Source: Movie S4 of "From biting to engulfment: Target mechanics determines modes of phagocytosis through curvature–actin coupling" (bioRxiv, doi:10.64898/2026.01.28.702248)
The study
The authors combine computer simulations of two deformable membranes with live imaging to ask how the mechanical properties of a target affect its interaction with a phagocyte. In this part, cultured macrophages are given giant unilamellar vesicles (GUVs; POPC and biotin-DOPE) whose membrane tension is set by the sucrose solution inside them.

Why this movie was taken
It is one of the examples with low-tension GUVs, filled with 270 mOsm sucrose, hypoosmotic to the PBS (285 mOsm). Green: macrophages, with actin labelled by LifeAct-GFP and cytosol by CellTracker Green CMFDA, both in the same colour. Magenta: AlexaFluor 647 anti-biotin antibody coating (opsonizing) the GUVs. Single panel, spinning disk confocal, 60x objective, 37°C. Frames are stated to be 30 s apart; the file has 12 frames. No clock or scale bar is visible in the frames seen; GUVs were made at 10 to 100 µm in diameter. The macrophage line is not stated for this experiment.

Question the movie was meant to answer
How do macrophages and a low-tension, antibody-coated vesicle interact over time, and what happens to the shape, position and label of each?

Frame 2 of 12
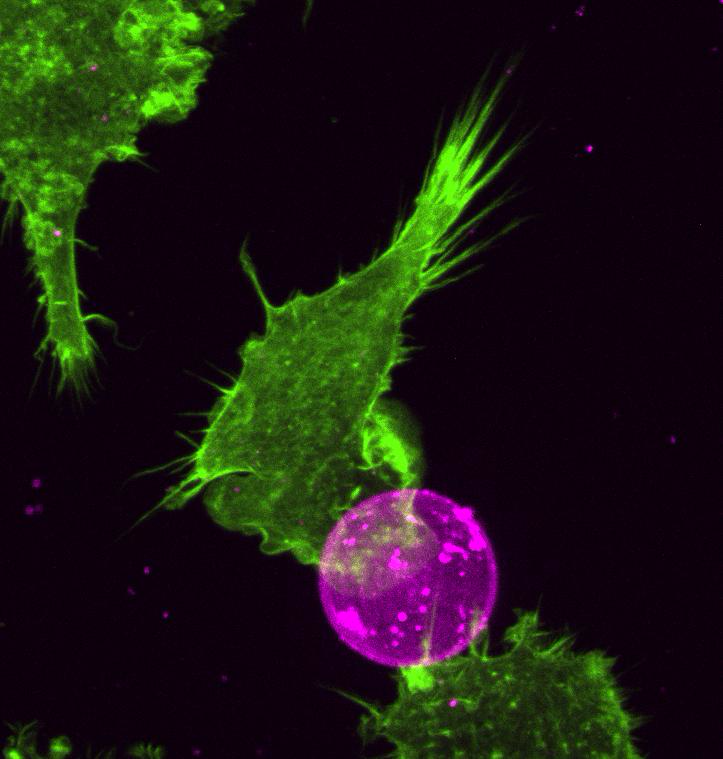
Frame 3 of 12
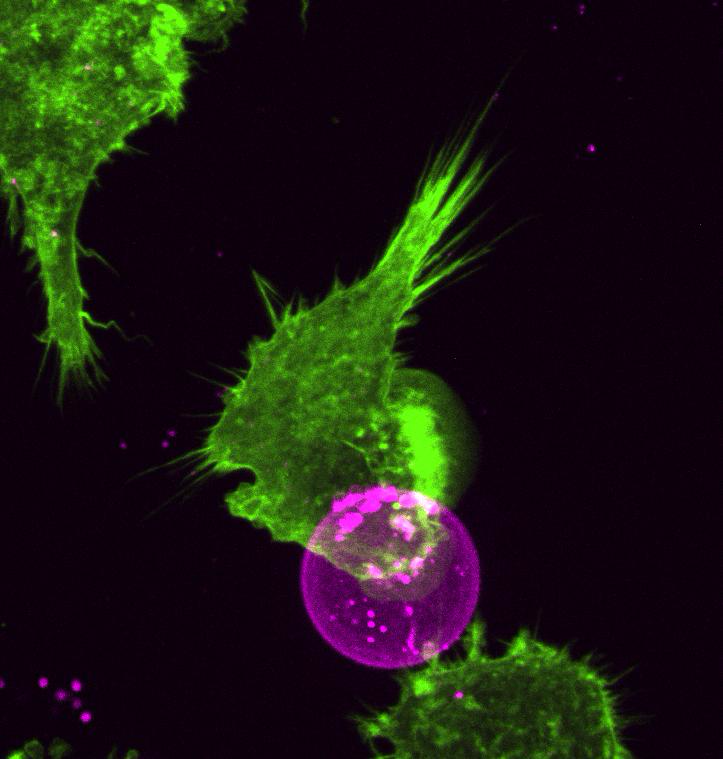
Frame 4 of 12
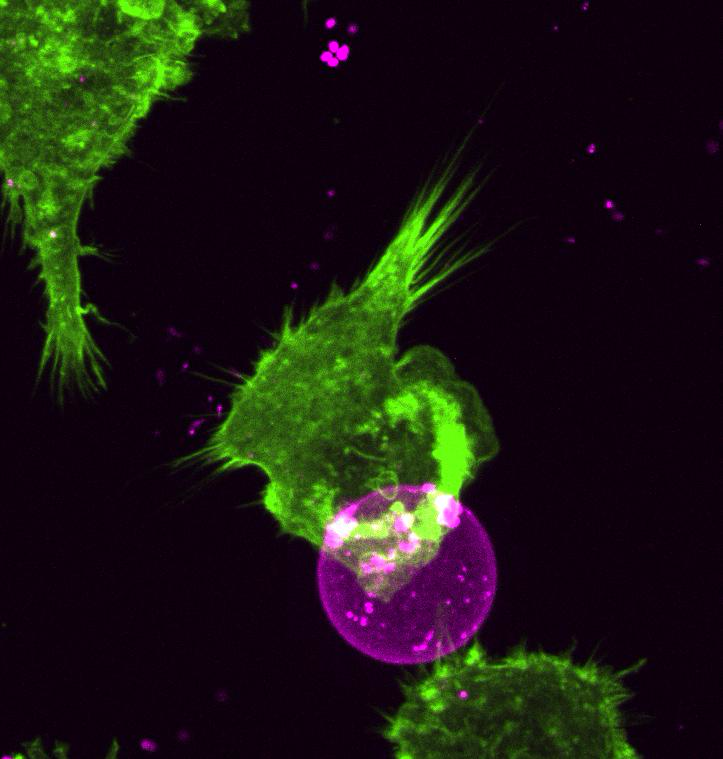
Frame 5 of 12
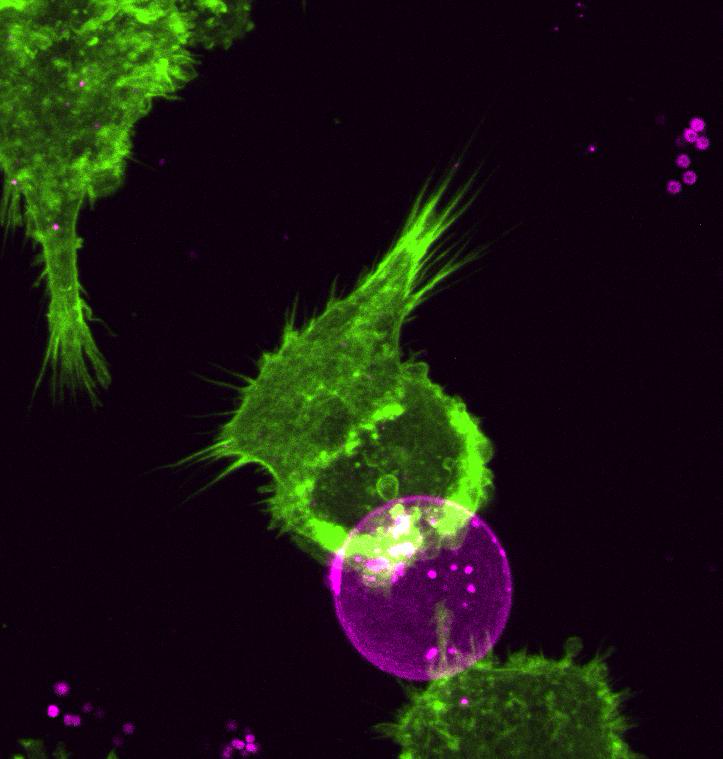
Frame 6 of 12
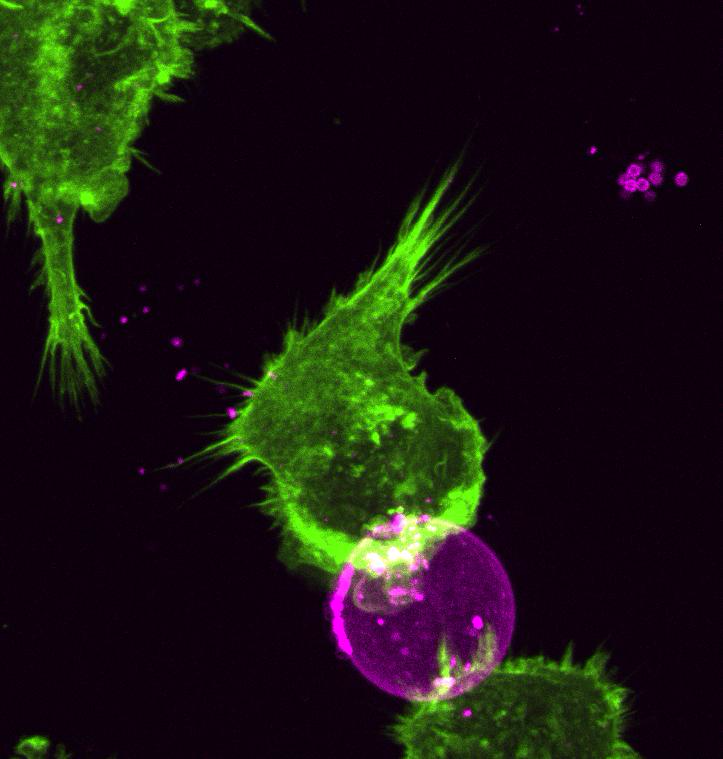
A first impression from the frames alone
An actin ring seems to expand away from the contact, then actin reappears centrally and collapses to a spot. Seen: a dense actin ruffle beside the contact (frame 2) becomes a thick band (frames 3-4). By frame 5 one band lies at the dome's outer edge and another crosses the cell body, with an actin-poor zone between them about as wide as the vesicle. The inner band breaks up by frame 6; a patchy mass fills the zone in frame 7 and shrinks to wedges (frame 8) and small spots (frames 9-10). Some of the strongest actin is therefore beside the target. Inference: this looks like a target-triggered actin wave or circular dorsal ruffle, with a second central pulse. It might divert actin from the cup, since coverage falls during frames 5-8. Alternatives are a misdirected cup lip that missed the sphere, or thick cell body changing shape; a nucleus or vacuole could contribute to the dim zone.

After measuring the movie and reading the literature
Actin ring sweeps one macrophage beside uneaten vesicle
In one macrophage that fails to swallow a soft antibody-coated vesicle, a bright actin patch beside the vesicle grows in about a minute and a half into a ring that includes the contact, then breaks up and is followed by a short-lived burst of actin in its middle; it resembles circular actin waves already described in this macrophage line.

What was not tested comes first. One projected panel with actin and cytosol in one colour cannot say whether the ring is on the upper or lower membrane, nor what set it off, and this is 1 event in 1 cell.

What is seen is clear. At frame 2 a small bright patch sits on the cell edge just outside the vesicle outline. It is a thick band at frame 3, a nearly closed ring at frames 4-5, and open at the rear by frame 6. Bright actin in the front of this cell rises from 255 to 6628 pixels over frames 1-5 and falls again; two neighbours stay far below.

The first reader's picture needs correcting. The ring does not spread evenly: its right and vesicle sides advance, the rear hardly moves. The contact is one side of the ring, with its greatest actin at frame 5, while coverage of the vesicle already falls from frame 4. These data do not show actin being taken from the cup. The frame-7 mass appears in a zone that was dim before and fades to spots; separate patches fit better than closing of the ring, but 30 s steps leave that open.

Some measurements go against a wave. From frame 2 to 5 the band and the cell edge travel the same distance, the edge first. Only in frames 3-5 does the band gain on the edge, at 20 of 22 angles. A band behind a protruding edge therefore stays a real rival. The speed, about 2.4 um/min, rests on the Fig 7C scale bar, which fits badly with the vesicle sizes in Methods.

A known circular actin wave still fits best, at about 60%: a review gives rings of about 10 um spreading at 2.4 um/min with a dim interior in RAW 264.7 cells on IgG glass, and these are RAW 264.7 cells. Circular dorsal ruffles are the other form.

By eye, 0 of 5 other movies show it, and only 2 are fair tests; my automatic ring finders were unreliable. In the other low-tension movie actin stays on the vesicles and bites form without a ring, which speaks against the ring being needed for biting. In the high-tension movie off-target ruffles are common, so chance is possible.

The paper shows this cell only from frame 7, and neither the passages found nor Fig S12 reports the ring. What is left as new is one example beside a free soft vesicle. Faster z-resolved imaging of many cells, with and without targets, would be needed.

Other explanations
1) Protruding lamella with a thick actin band behind its edge, then rounding up (0.2). For: band and edge move equally over frames 2-5, edge first; rear arc static at the lobe-body junction. Against: the band closes on a slowing edge in frames 3-5 at 20 of 22 angles; a rear arc and dim centre are not expected of an edge band; the band is about 250 against a median of 100 over the thick body, though saturated.
2) Misdirected or oversized cup lip as a separate explanation (0.15). For: continuous with the real cup margin and label clusters. Against: starts outside the vesicle outline, and its rear crosses the cell body. It overlaps with the wave reading, since the review treats a flat cup as such a wave.
3) Drift, splice, bleed-through (0.03): not supported.
Contributor, not a cause of moving bands: nucleus or vacuole; a dim oval persists in frames 8-12.
Separate question, the trigger: spontaneous ruffling unrelated to this vesicle is not excluded (perhaps 0.4); off-target ruffles are common in movie 2.

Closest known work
Nearest opened: PMC12111861, a review reporting Masters et al.: RAW 264.7 on IgG glass, rings of about 10 um, 2.4 um/min, 166 s period, actin-depleted interior. Same: cell line, Fc stimulus, dim interior, similar size and (if the scale holds) speed. Differs: flat rigid IgG glass and TIRF, against a free soft vesicle. The primary paper was not found by search, so not read.
PMC5481797 (opened in part): circular dorsal ruffles start at a spot, expand, reverse near edge or nucleus, collapse, form macropinosomes. Same: spot, ring, later central actin. Differs: not phagocytosis; smooth contraction not seen here; those rings do not reach the edge, this band comes within about 15-22 px of it.
PMC12716991 (opened in part): Cornell et al., GUV tension and trogocytosis; passages found give filopodia, retraction and bites, no ring beside the target.
Abstract only: PMC8355319, PMC9329332 and PMC9560619.
Left as new: one example of such a ring beside, and including, a failing cup on a free soft vesicle.

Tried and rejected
Bright actin by 2.5 x cell median: rejected, the limit passed the 8-bit ceiling in frames 4 and 7-12; fixed level 200 used. Dim-zone area by threshold: leaked into the body. Ring finders: not sensitive or not specific. Phase-correlation drift gave false 35-68 px jumps at frames 4-6; a direct match of a neighbour's tail gave at most 3 px. Vesicle fits at frames 11-12 are spoiled by a second vesicle and not used. 'Band outruns the edge' as a general statement: withdrawn, true only for frames 3-5. Diversion of actin from the cup: not supported on timing. Hidden labelled vesicle: rejected.

